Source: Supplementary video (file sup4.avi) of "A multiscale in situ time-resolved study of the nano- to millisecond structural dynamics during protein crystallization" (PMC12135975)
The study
The authors follow salt-induced protein crystallization in solution with optical microscopy, light scattering and neutron methods, comparing salt conditions and two protein-salt systems.

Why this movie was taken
It is the microscopy record of one of two salt conditions. The sample is human serum albumin at 75 mg/ml with 4.875 mM LaCl3, in heavy water (D2O); there are no cells. It sits in a cavity microscope slide under a cover slip, and air bubbles can lie in the observed area. Bright-field transmission, 10x magnification, no stain or fluorescent marker: grey levels show only how light passes through the sample. Single panel; this appears to be the version without the outlines drawn by the analysis. Images were acquired every 30 min, with the stage moving between two samples; whether every acquisition is a movie frame is not stated. No clock or scale bar is visible in the first and last frames.

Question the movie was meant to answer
Do protein crystals appear under this condition, and if so when, where in the field, and how does their projected area change with time?

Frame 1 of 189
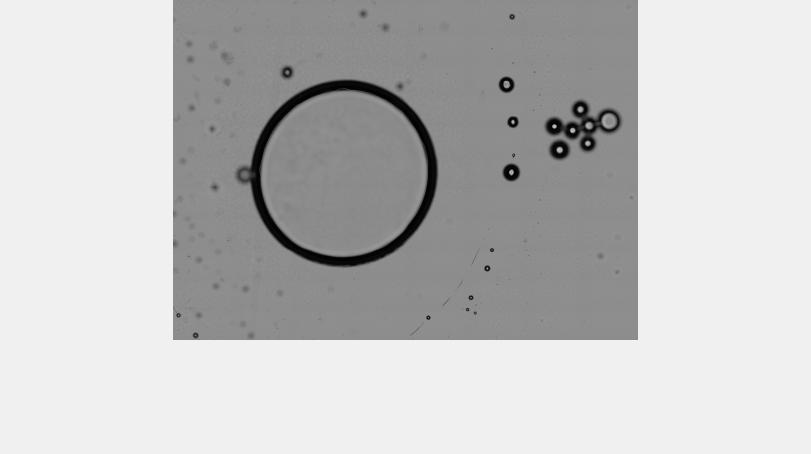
Human serum albumin, the main plasma carrier protein, is here a purified solute, and the question is whether its molecules assemble into a crystal. Albumin is known to carry net negative charge near neutral pH, so the molecules repel one another. In related work, trivalent ions such as Y3+ and La3+ bind surface carboxylates of acidic globular proteins, neutralise charge and bridge neighbouring molecules, although in albumin crystals grown with Y3+ most lattice contacts are directly between proteins (PMC10698144). D2O often, though not always, strengthens protein association (PMC10544019). At 75 mg/ml, about 1.1 mM, this sample holds roughly four La3+ per albumin. The resulting attraction can yield clusters, dense protein-rich liquid or, when contacts repeat in register, a lattice. The movie tests whether and where nuclei appear and how fast they grow as they deplete dissolved protein.

For now the albumin appears to be still dispersed: the solution between the inclusions is even and clear, with no faceted body. Clusters or nuclei below optical resolution could already exist. The large dark-rimmed circle and the smaller rings near it are most likely air bubbles, whose gas-liquid interfaces might later adsorb protein or favour nucleation. The blurred specks are out of focus and could be debris, aggregates or tiny droplets; the fine broken line is probably a scratch or fibre, though growth along it would suggest otherwise.

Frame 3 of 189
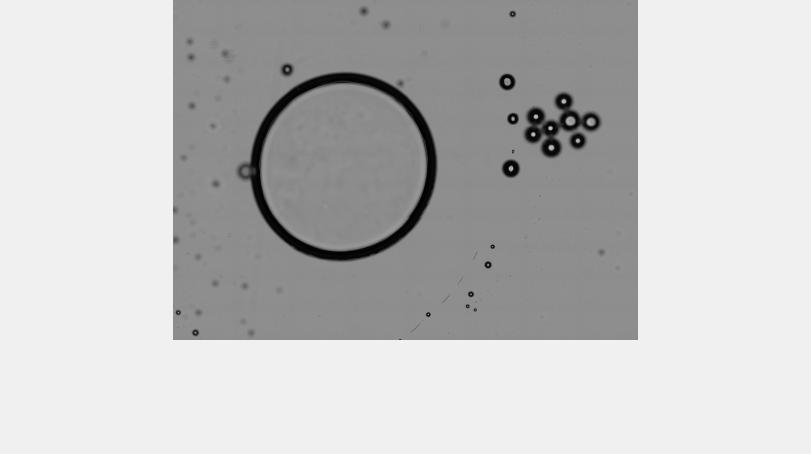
The albumin still shows no visible crystal: the solution stays even and clear, with no faceted body in it. If La3+ has already bridged molecules into clusters or nuclei, these remain too small to resolve, so the sample is probably in a lag before visible growth.

What moves is the raft of small rings, which drifts steadily toward the neighbouring column of rings and loosens and regroups as it goes. An eighth member joins early in the interval, its origin unseen. The column and specks shift only together, as expected from stage repositioning, so the raft is free while they are probably stuck to glass. Strong dark rims and mobility suit gas bubbles better than protein-rich droplets. Slow flow or capillary attraction could move them, and adsorbed albumin, known to be surface-active, may hinder their fusion.

The broken line has not lengthened, which supports a scratch or fibre over a growing crystal.

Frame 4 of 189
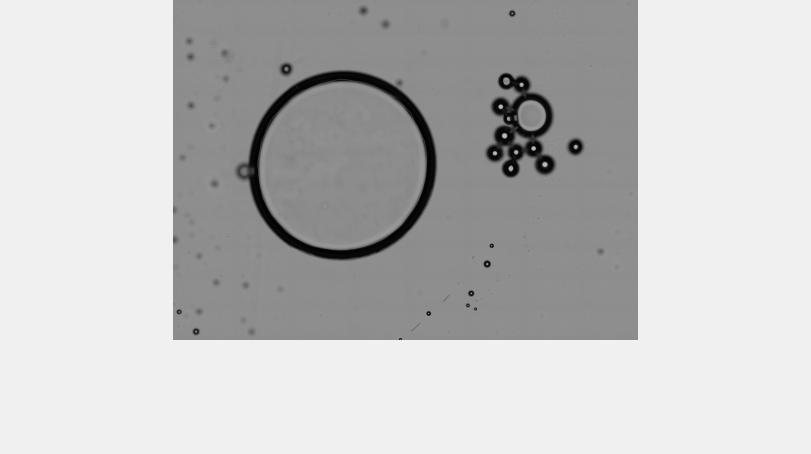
The albumin still shows no crystal, since the solution between the inclusions remains clear, so the visible rearrangement belongs to gas rather than protein. The raft has reached the column and packed among its members. The two end members stay put while their neighbours shift, supporting the view that they are stuck to glass and now snag the drifting bubbles; the small middle member is nudged out of line, so it was held weakly or not at all.

A much larger bubble now sits in the cluster. Its volume is roughly ten times that of a small neighbour if both are spheres, and eight small mobile bubbles remain, so fusion of just two raft members cannot explain it. It probably drifted in, though unseen mergers combined with new arrivals are possible. The bubbles touching it remain separate, consistent with an adsorbed albumin film slowing coalescence, although slow film drainage alone could do this.

Two segments of the broken line have faded. That argues further against a growing crystal, but also weakens my permanent-scratch reading; loose residue or compression could explain it.

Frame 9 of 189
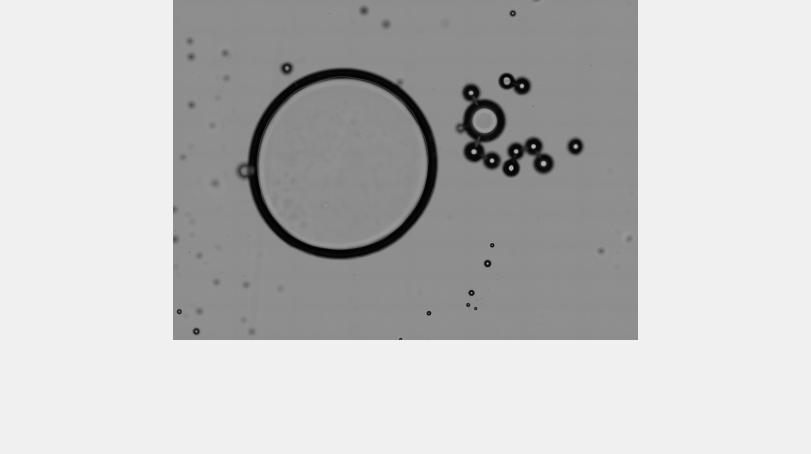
The albumin may be giving its first visible hint of a new phase. A small, blurred body appears faintly at a fixed place near the right margin at about 2 h and darkens and enlarges in each frame, and a dark object edges into view at the top. Growing crystals are one possibility, with La3+-induced attraction letting albumin order into a lattice, but neither shows facets, so droplets, aggregates or arriving bubbles remain open. The rest of the solution stays clear, so any nucleation is sparse.

The gas cluster pulls apart. The larger bubble moves toward the giant one with three small companions, fast at first and then almost stopping. One companion is the middle member of the former column, which was therefore not firmly stuck. A fourth small bubble shifts once and stops, while seven others stay put, probably pinned to glass. All eleven small bubbles are still present, so none have fused, which fits films stabilised by adsorbed albumin without proving it. The slowing suggests decaying flow, or pinning of the moving group.

The broken line has vanished, so a permanent scratch is now unlikely; loose residue or compression fits better. Fine spots inside the giant bubble are possibly condensation on the glass.

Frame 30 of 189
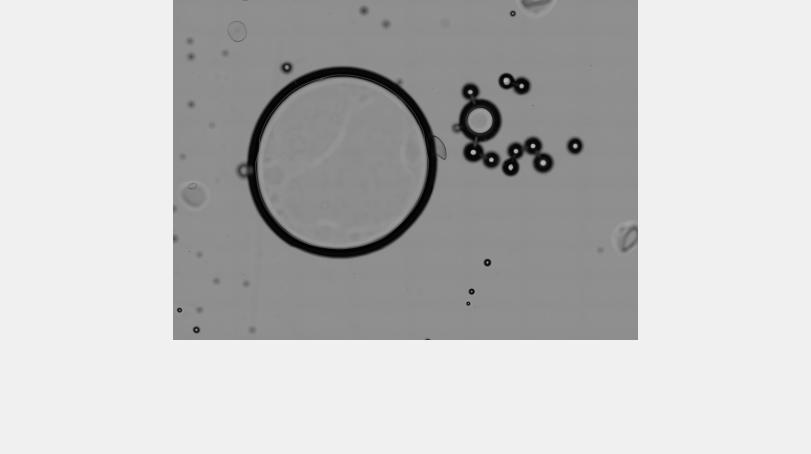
Albumin is now probably crystallizing. Two bodies, one at the upper left in open solution and one on the giant bubble's rim, first show as tiny outlines at about 5.5 h, and one among the left-hand specks follows within the next few frames. The two suspected earlier at the right and top margins keep enlarging, and a small outlined body appears over the left-hand one at about 13 h. All grow at fixed places. Their thin, faint outlines suit a hydrated protein phase close to the solution in refractive index, unlike gas, so arriving bubbles now look unlikely. The rim body's pointed corner and the right body's angular interior favour a lattice over liquid droplets, although the rounder ones remain ambiguous. Staggered appearance suggests continuing, sparse nucleation, with dissolved albumin and La3+ probably adding to each surface. The gas interface may have aided one nucleus, but the others formed away from it.

Several of the smallest bubbles shrink and vanish, as expected if higher internal pressure drives their gas into solution. Many of the fainter blurred specks also fade; they may be bubbles doing the same, or protein droplets feeding the crystals. Inside the giant bubble, patches enlarge and merge, supporting condensation on the glass.

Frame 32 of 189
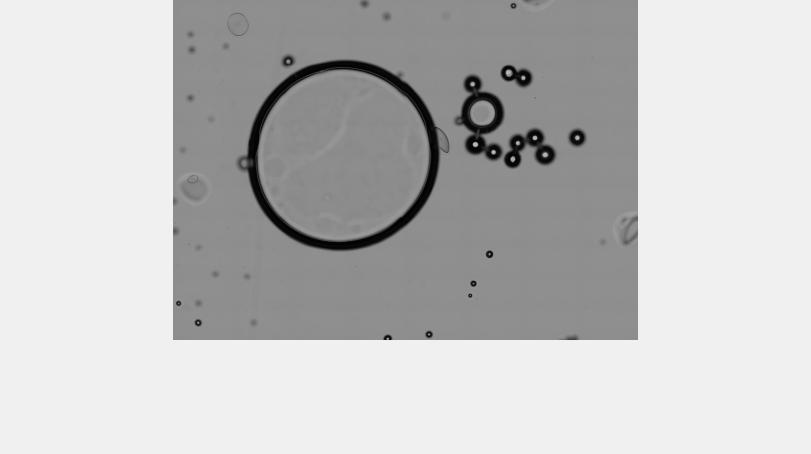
Albumin probably keeps adding to the bodies that have already nucleated rather than starting many new ones. The body on the giant bubble's rim extends a little in each frame, keeping its pointed tip and thin outline, and the faint body at the upper left also widens slightly. Gradual enlargement at fixed sites fits albumin and La3+ joining existing surfaces, a process that uses up dissolved protein. These outlines are close to the resolution limit, so the rates are uncertain. The upper-left body remains rounded, leaving its crystalline nature open. No new body clearly forms in the solution; the objects at the lower margin come into view as the stage shifts, and the dark, straight-edged one among them is not outlined like the protein bodies and may be debris or gas.

The gas is nearly static, and the cluster's small bubbles remain separate. The giant bubble's edge shows a brief kink, then a subtler one elsewhere, possibly a contact line slipping locally on the glass; slight motion during acquisition could also explain this.

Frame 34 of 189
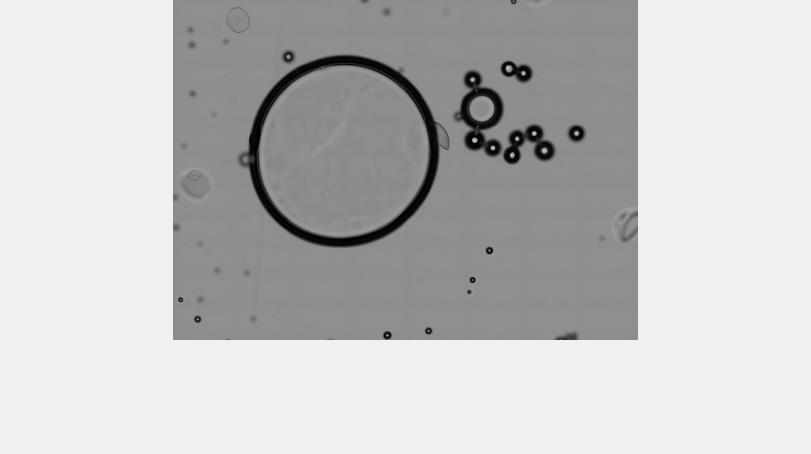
Albumin keeps joining bodies that have already nucleated, and no clearly new one starts in the open solution. The pointed body on the giant bubble's rim reaches slightly farther along and away from the gas, and the upper-left body and the small outlined body overlying the blurred left-hand one also widen a little. These gains are near the resolution limit, but slow spreading from fixed sites still fits albumin, held together with the help of La3+, adding to existing surfaces. The dark object at the lower margin shows more mainly because the stage shifted.

A slight bulge appears on the giant bubble's left rim, just above a small attached bubble. It could be a new protein body starting at the gas edge, like the one on the opposite rim, or a local slip of the contact line.

The clearer change is inside the giant bubble, where the pale-edged patches along its lower side fade quickly and then stay faint. If these are condensed water on the glass, they probably touched the surrounding solution and drained into it, though evaporation is possible. The small bubbles in the cluster remain separate.

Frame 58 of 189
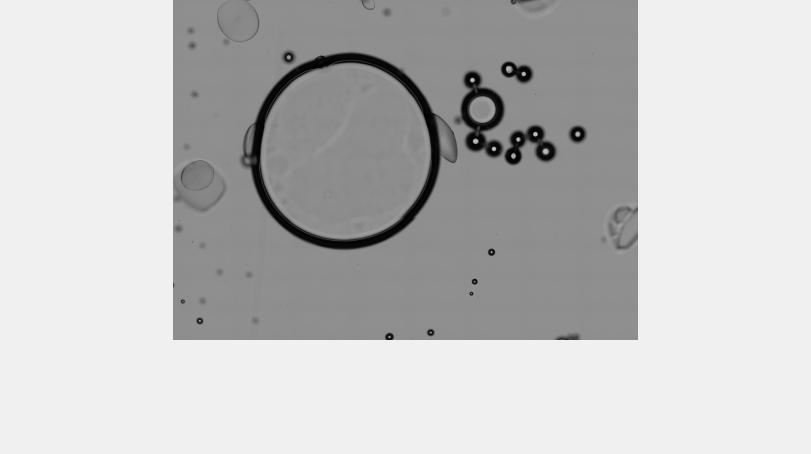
Albumin crystallization is now clearly in a growth phase. The upper-left body widens by about two-thirds, nearly tripling its projected area, and the body on the giant bubble's right rim lengthens similarly while keeping its pointed tip. Steady enlargement without an obvious plateau suggests that dissolved albumin and La3+ still supply these surfaces. The blurred left-hand body gains straighter sides and a corner, favouring a lattice, while the small body overlying it enlarges but stays rounded; they probably lie at different depths.

Nucleation also continues. The left-rim bulge grows into a thin-outlined lobe, probably a crystal, and a smaller body emerges later on the upper rim. Repeated appearance here supports nucleation aided by the gas interface or glass contact line, perhaps through adsorbed albumin. Another small outlined body starts away from the gas, beside a blurred speck at the top margin, about a third of the way through the interval.

The giant bubble grows slightly taller at unchanged width, its projected area rising by about 3%, so it is gaining gas or the liquid around it is receding. Most remaining blurred specks persist, giving little sign that they feed the crystals.

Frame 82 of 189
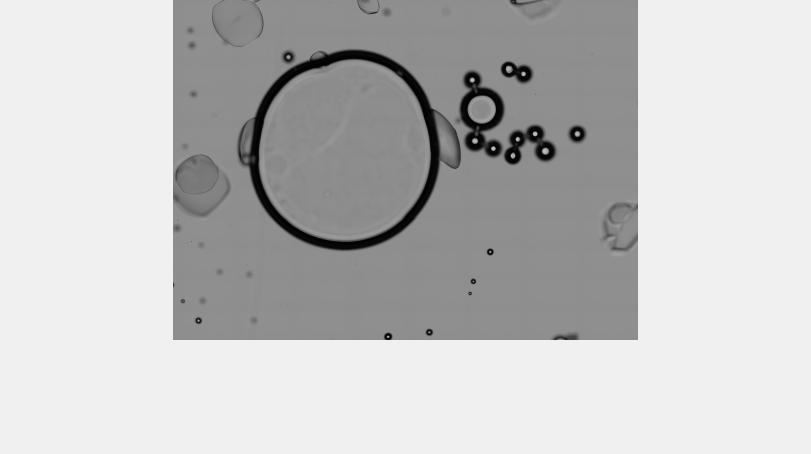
Albumin keeps adding to existing crystals, but growth is slowing. The upper-left body widens by about a fifth, gaining roughly half again in projected area, whereas it widened by about two-thirds over the previous equal interval. The rim bodies and the small body on the left-hand crystal also enlarge gradually. The young body beside a speck at the top margin grows relatively fast and develops straight edges and corners, so it too is probably a crystal. Falling supersaturation as La3+ and albumin leave solution is the likeliest cause of the slowing; slower diffusion or confinement by glass could contribute. The upper-left outline now has slightly flatter sides, making a droplet less likely.

The body on the giant bubble's upper rim emerges as a distinct lobe, and the gas boundary dents beside it while flattening next to the side bodies. This strengthens the idea that growing solid displaces the interface locally. Elsewhere the gas boundary advances, and its upper-right rim overruns a fixed blurred speck, which then shows as a tiny pale spot within the rim. No further body appears in the open solution, so sparse existing nuclei probably take up most of the protein now crystallizing.

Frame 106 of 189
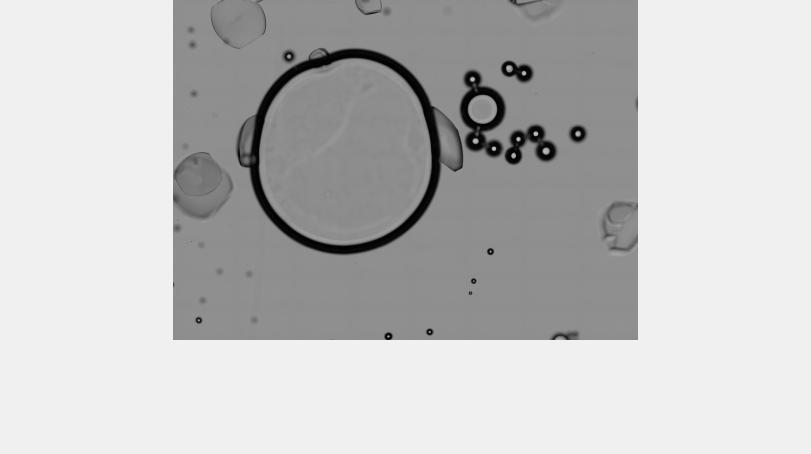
Albumin is still joining existing crystals, but more slowly. The upper-left body widens by less than a tenth, about a third of its previous gain, which fits further loss of supersaturation as La3+ and protein leave solution, although slower transport could contribute. Straighter sides and sharper corners develop on this body, on the right-rim body and on the small crystal at the top margin. The small body over the left-hand crystal also enlarges and begins to show a corner and a straight edge. Slow attachment probably lets lattice planes control shape, making liquid droplets less likely. No new crystal is evident in open solution.

The giant bubble lengthens downward, away from its flanking crystals, while its width hardly changes. Crystals may push gas toward the unobstructed rim, but its projected area rises by about 4%, and the cluster's larger bubble, which touches no crystal, expands too. Gas gain or liquid loss therefore probably contributes. A small part could come from tiny bubbles that dissolve: one at the lower left disappears, and so does the small bubble beside the cluster's larger one, once a member of the column, which has been shrinking for many hours. Both losses are expected if higher internal pressure drives gas out of the smallest bubbles.

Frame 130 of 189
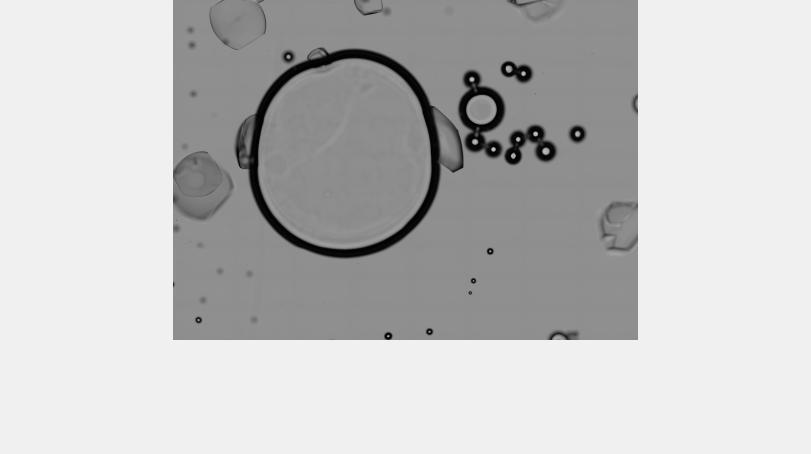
Albumin crystallization is approaching a plateau. The upper-left crystal widens by only a few percent, against just under a tenth over the previous equal interval, and the right-rim crystal barely advances. Dissolved albumin and La3+ have probably fallen close to balance with the lattice, although slow transport could also limit growth. A rounded feature develops inside the small body over the left-hand crystal; a surface step, an inclusion or contact with the glass could each explain it. No new crystal is evident in the open solution.

The left-rim crystal still creeps outward, but its main change is internal. A dark oblique streak appears within it from one frame to the next, at about 57.5 h, then persists and spreads into several lines. Such speed suggests a crack or partial detachment rather than facets meeting by growth.

The giant bubble keeps extending downward at nearly constant width while its flanking crystals hardly grow, so displacement by crystals is an unlikely cause. A dark-rimmed bubble at the right margin extends inward, one at the lower margin enlarges, and the cluster's larger bubble expands as well. Gas coming out of solution or liquid loss would act on all of them at once; the remaining small bubbles show no obvious loss that would make them the source.

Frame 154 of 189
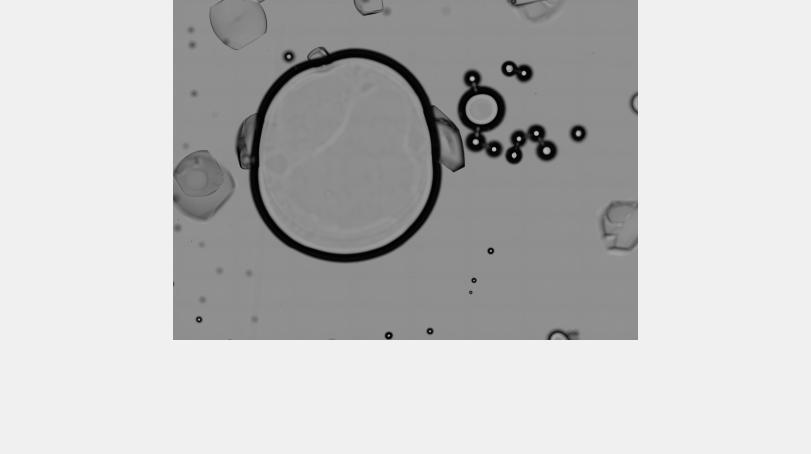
Albumin crystals have essentially stopped growing. The upper-left crystal's width is unchanged within measurement error and the right-rim crystal keeps its outline, so dissolved albumin and La3+ are probably near balance with the lattice, although blocked surfaces or slow transport could also hold growth back. No new crystal is evident in open solution.

The right-rim crystal instead changes internally. A dark, oblique line appears abruptly about two-thirds of the way through the interval, running from the gas side across its upper part, and then persists. Such speed without outward growth suggests a crack, or partial detachment from glass or gas. The streaks in the left-rim crystal also darken and branch, so both large crystals touching the gas are now affected. Protein crystals are known to be soft and water-rich, so pull from the gas interface or local drying could cause it.

The giant bubble still extends downward at a steady pace, and the right-margin bubble and the cluster's larger bubble also enlarge slightly. With crystals static, this further favours gas gain or liquid loss over displacement by crystals.

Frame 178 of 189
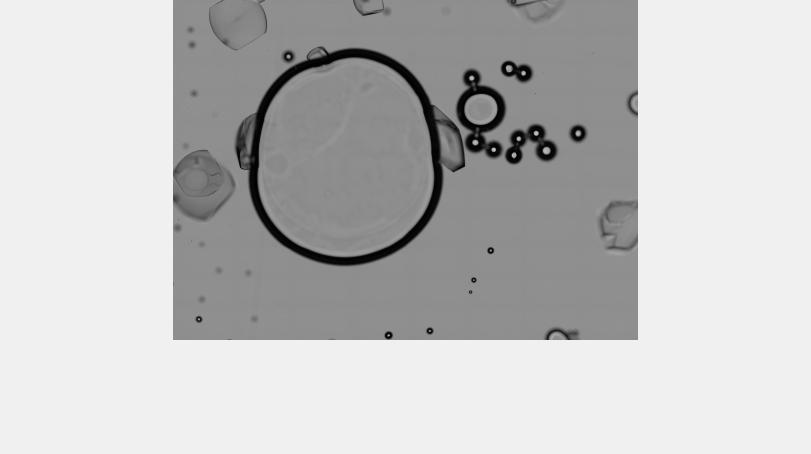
Albumin crystallization remains at its plateau: the upper-left crystal and the crystals on the giant bubble's rim keep their outlines, and no new crystal is evident in open solution. Any remaining exchange of albumin and La3+ with the lattice is therefore too small to see, as expected near solubility balance.

Internal damage probably continues without growth. In the small body over the left-hand crystal, a wavy dark line appears early in the interval between the rounded feature and the outer edge, and it darkens and is joined by fainter lines. Slow sharpening like this fits a crack opening gradually. This body is not against the gas, so contact with a bubble is not required. The dark line in the right-rim crystal persists without spreading, so if it is a crack, it has neither healed nor advanced.

Gas still changes while protein does not. The giant bubble extends slightly downward and bulges just below the side crystals, leaving a sharper notch at the right one's lower end. The crystals probably pin the gas boundary while its free lower part advances, through gas gain or liquid loss. The right-margin bubble also creeps inward, but the small bubbles show no matching shrinkage, so liquid loss remains plausible.

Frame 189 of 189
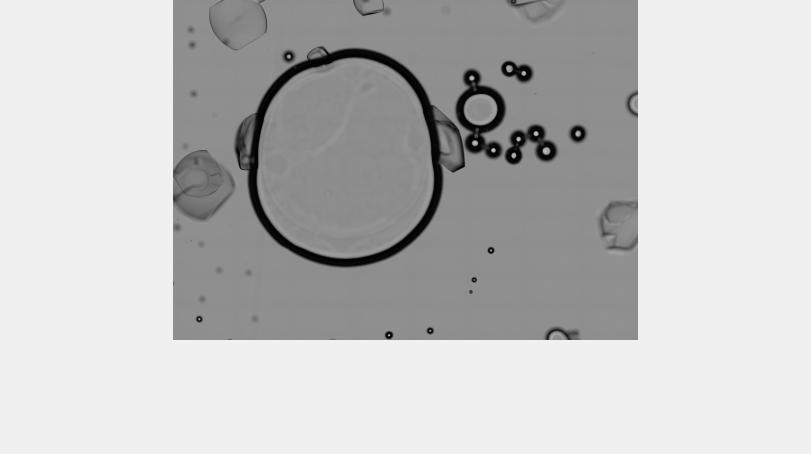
Albumin crystals end the movie at their plateau: outlines at the upper left and on the giant bubble's rim are unchanged, and no new crystal is evident in open solution. Dissolved albumin and La3+ are therefore probably near solubility balance with the lattice, although slow transport could also hide residual growth.

Two crystals instead change internally. Early in the interval a second dark line appears abruptly in the right-rim crystal, curving from the gas side across its lower part. Later, the rounded feature in the small body over the left-hand crystal abruptly opens on one side, where an oblique line runs past that body's outline toward the edge of the crystal beneath. Both persist to the end. Sudden change without growth again suggests cracking or partial release from glass, making my surface-step reading less likely. Drying or relaxing stress in a soft, water-rich lattice could cause it.

The giant bubble still creeps downward. Its lower-left rim flattens briefly, then rounds out, as if the contact line caught on the glass and slipped. The small bubbles neither fuse nor visibly shrink, so liquid loss remains plausible for both gas expansion and cracking, but unproven.

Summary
Human serum albumin starts dispersed. La3+ probably neutralises and bridges surface carboxylates, creating the attraction that lets molecules lock into a lattice; in albumin crystals grown with Y3+, most lattice contacts are directly between proteins (PMC10698144). If every 30-minute acquisition is a frame, the movie spans about 94 h. The solution shows no crystal through frame 4 (1.5 h). A body at the right margin is faintly visible at frame 5 (2 h), one at the top by frame 9 (4 h), and thin-outlined bodies at the upper left and on the giant bubble's right rim by frame 12 (5.5 h). Others follow until about frame 54 (26.5 h), all growing at fixed sites. Growth is strong from frame 34 to 58 (16.5–28.5 h), when the upper-left body widens by two-thirds. It then slows, with straighter sides and sharper corners, and nearly stops by frames 130–154 (64.5–76.5 h). Falling supersaturation, as the lattice takes up albumin and La3+, is the likeliest cause, though slow transport could contribute. Late changes are internal: dark lines appear in three crystals, probably cracks. Meanwhile the giant bubble and other larger bubbles expand, through gas gain or liquid loss.

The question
Albumin does crystallize here, most probably, but the movie answers the question only partly. Frames 1–4 show no crystal, frames 5–12 the first small bodies, frame 30 probable crystals, and frames 58–130 increasingly clear facets. Crystals are sparse: at the upper left with a neighbour at the top edge above it, at the left (two overlapping), at the top and right margins, a late small one beside a speck at the top, and on the giant bubble's left, right and upper rims. The growing dark-rimmed object at the lower margin is probably a bubble. The upper-left crystal's projected area nearly tripled over frames 34–58, rose by about half by frame 82 and by about 15% by frame 106, then levelled off. Absolute areas need a scale; several crystals, including this one from about frame 40, are cut by the field edge, overlap or meet gas; lattice order is not shown.

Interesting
Three crystals form on the giant bubble's rim. Adsorbed albumin or the gas–glass contact line may aid nucleation, but chance and local drying remain possible. I am moderately sure that this site matters. Replicates with and without bubbles, comparing nucleation per length of rim with open solution, would test it.

Albumin bodies look rounded during fast growth and faceted when growth slows. High supersaturation may roughen the surfaces, or a dense liquid precursor may order later. The shape change is fairly secure, its cause uncertain. Polarised light from onset, diffraction and varied supersaturation could separate these.

Dark lines appear without outward growth in the left-rim crystal (frame 116, 57.5 h), the right-rim crystal (frames 146 and 180) and the small left-hand body (gradually from about frame 158, then suddenly at 186). In the companion 4.5 mM movie, crystals touching gas also darken inside late, an isolated one later shows lines, and the gas body spreads between crystals, so the behaviour is not peculiar to this sample. Stress from drying or gas contact may crack the soft lattice; release from glass is an alternative. Cracking is probable, drying speculative. Sealed, bubble-free controls, weighing for water loss and focus stacks would help.

